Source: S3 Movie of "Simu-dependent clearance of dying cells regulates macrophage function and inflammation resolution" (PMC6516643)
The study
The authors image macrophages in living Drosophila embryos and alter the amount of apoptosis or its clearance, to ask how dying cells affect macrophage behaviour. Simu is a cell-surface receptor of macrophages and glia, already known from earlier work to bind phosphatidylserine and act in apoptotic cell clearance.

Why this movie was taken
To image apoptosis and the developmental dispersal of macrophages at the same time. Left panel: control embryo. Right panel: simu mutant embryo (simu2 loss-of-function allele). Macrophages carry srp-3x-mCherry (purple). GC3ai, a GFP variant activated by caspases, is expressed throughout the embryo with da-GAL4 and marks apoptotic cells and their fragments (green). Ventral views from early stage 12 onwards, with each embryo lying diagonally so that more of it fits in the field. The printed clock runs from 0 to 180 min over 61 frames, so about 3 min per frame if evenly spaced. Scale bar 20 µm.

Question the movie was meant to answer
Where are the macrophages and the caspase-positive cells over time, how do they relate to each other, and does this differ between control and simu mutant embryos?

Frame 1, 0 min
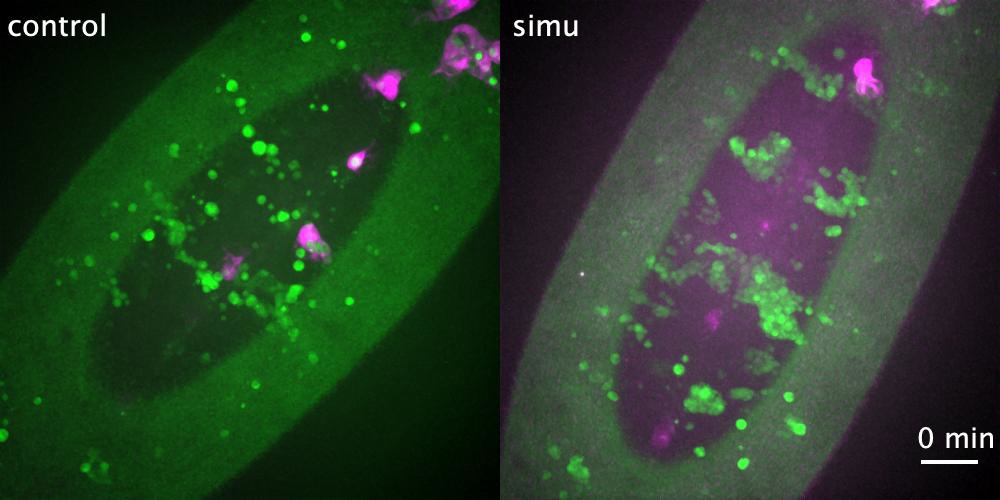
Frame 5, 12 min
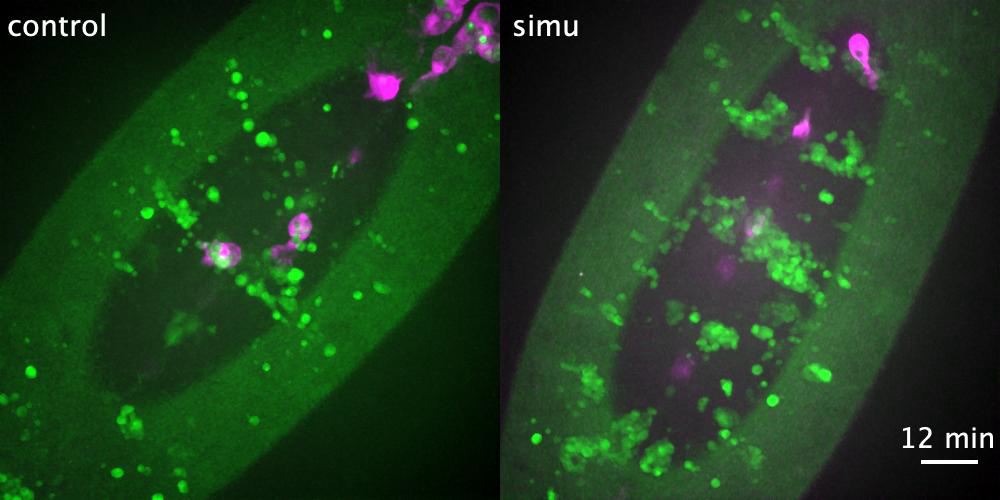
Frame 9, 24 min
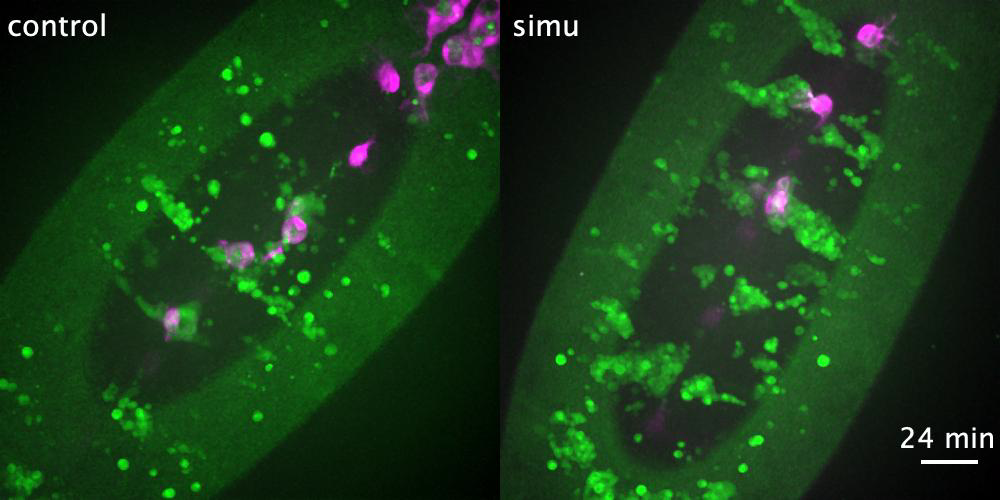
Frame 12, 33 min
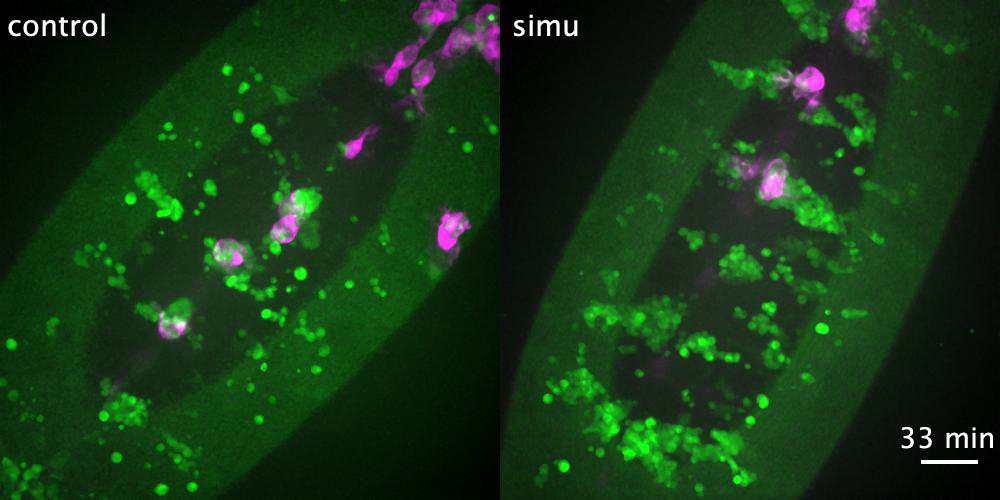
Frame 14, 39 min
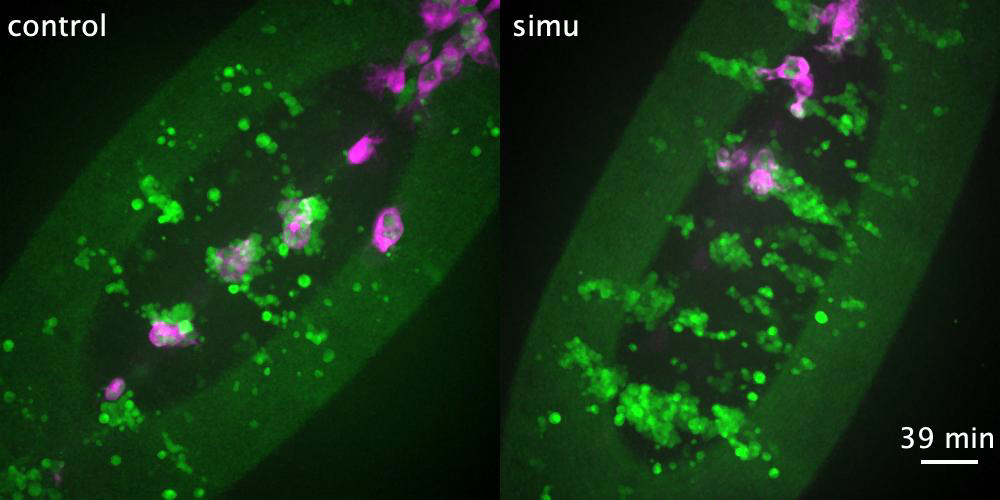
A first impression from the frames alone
Lateral corpses in the control decline where no macrophage is seen to visit. Seen: many scattered GC3ai-positive bodies flank the control midline in the first 40 min and most have gone by the later frames, although macrophages stay mostly on the midline and only a few cross the sides. One lateral clump remains bright throughout, so uniform bleaching or a display change cannot explain all of the loss. In the mutant, lateral debris persists or gathers into clumps. Established: glia also use Simu in corpse clearance. Inference: part of the genotype difference may come from glia or other non-macrophage phagocytes rather than from macrophages. Loss of focus as the embryo changes depth is an alternative.

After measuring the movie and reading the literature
Side corpses fade away from visible macrophages
In one normal fly embryo, dying-cell fragments beside the midline dropped from about 52 to 20 in ground where no macrophage signal was seen, but which cells removed them, or whether they only moved out of view, was not tested.

No test here identifies the cell that removes lateral corpses: there is no glial or epidermal marker, no full-depth stack and no cell-specific rescue. What can be checked is whether corpses are lost where no macrophage is seen.

In the one control embryo they are. In lateral ground never within 8 px of macrophage signal, bodies fall from 52.5 to 20.3 between frames 11-16 and 41-46, while visited lateral ground stays at 15.8 and 15.2. The mask places 89-99% of midline bodies at a macrophage at frames 31-46, so it finds contact when contact is there. The loss survives a background-scaled threshold, 54 to 25. Frames 57-61 are excluded because the embryo shifts.

Individual fates are less uniform. Of 7 hand-seeded bodies, 4 dimmed and 3 did not, one of the latter ending at a macrophage. The clearest pictures show a macrophage passing a clump and a sphere and leaving both, after which they dim; these were passed by, not unvisited. Of 89 never-visited tracks, 21 faded by half; of those 12 narrowed and 1 widened, but over all 89 median width did not fall. The border and contrast of the dark central ellipse also drift, and the stack covers only the gap between epithelium and CNS. Movement out of view is therefore a serious rival, as is decay of the reporter without any phagocyte, since basal green halves.

The mutant keeps more bodies (background-scaled 53 and 53 at frames 16 and 46), but falls to 35 by frame 51, and its fitted midline misses the macrophage line. With one embryo each, I do not claim that the control loss depends on Simu.

The most likely reading, about even odds, is that some lateral corpses are cleared by cells other than macrophages. Glia are one candidate and clear corpses in the CNS. Many fading bodies, however, lie over a bright peripheral band that I take to be epidermis, and Simu and Draper are expressed in ectoderm, described as a non-professional phagocyte. That part is inference.

The source paper states the shared macrophage-glia role and shows stills, amounts and end points; I found no fate of lateral corpses there. Stage 15 movies agree in end state only, 13 against 47 bodies outside macrophages. The nearest paper opened, CharON, already shows live corpse processing in glia. What remains is a counted loss away from visible macrophages in one embryo: a new case of a known kind, and a reason to test epidermal, glial and macrophage rescue.

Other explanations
1. Leaving the imaged slab or defocus, about 25%. For: maximum projection of a limited stack; the measured left border of the dark ellipse moved from -67.5 to -87.5 px between frames 19 and 49 and its edge contrast fell from 1.64 to 1.34; among all 89 never-visited control tracks 18 widened and 27 narrowed by >10%, no clear trend. Against: of the 21 that faded by half, 12 narrowed and 1 widened, though dim-spot fitting could bias this; the 4 seeded bodies that dimmed narrowed or kept width; a small neighbouring dot stays bright, but may lie at another depth.
2. Autonomous decay, rupture or bleaching of the reporter, about 20%. For: basal green halves; a dead cell may lose GFP with no phagocyte. Against: loss survives a background-scaled threshold; neighbours fade at different times.
3. Macrophage uptake outside the slab or by undetected thin processes, or material removed in passing, about 5%. For: faint haze round the passing macrophage, and the sphere dims mainly during and after that pass (frames 31-37). Against: bodies remain after it leaves.
4. Embryo difference rather than genotype: open. One embryo each; simu severity varies in S4 Fig; continuing death could hold mutant counts up.

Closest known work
Nearest opened: PMC7612538 (CharON). Same: live tracking of corpses in the fly embryo, with acidifying corpses in CNS glia away from macrophages. Differs: acidity reporter and CNS glia; passages read do not cover lateral superficial bodies or simu. What is left as new: a count of lateral superficial bodies lost away from visible macrophages in one control embryo.
PMC7428013 (opened): repo mutants lose glial clearance and load macrophages; no fate of lateral corpses.
PMC5852079 (opened): Simu and Draper in glia and ectoderm; expression, not live ectodermal clearance.
PMC10952863 (opened): review, macrophages and glia as the embryonic phagocytes.
PMC5742343 (opened): review, epithelial cells also engulf.
PMC2730188 (original Simu paper): not in the open collection, not read; may already contain the ectodermal case.

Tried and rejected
Phase-correlation drift: useful only for the late shift. Kymographs: too crowded for single fates. Fixed-midline counts after frame 56: rejected because of the shift. Mutant axis fit: does not follow the mutant macrophage line, so mutant band, track and never-visited figures are only indicative. Ellipse-edge finder: jumps on some frames, but its slow control trend speaks against a constant depth. One hand-seed run failed, rerun; two seeds fell on the same body, leaving 7; clump traces may switch between spheres. The width argument from the first draft was narrowed because it held only for the 21 faded tracks.

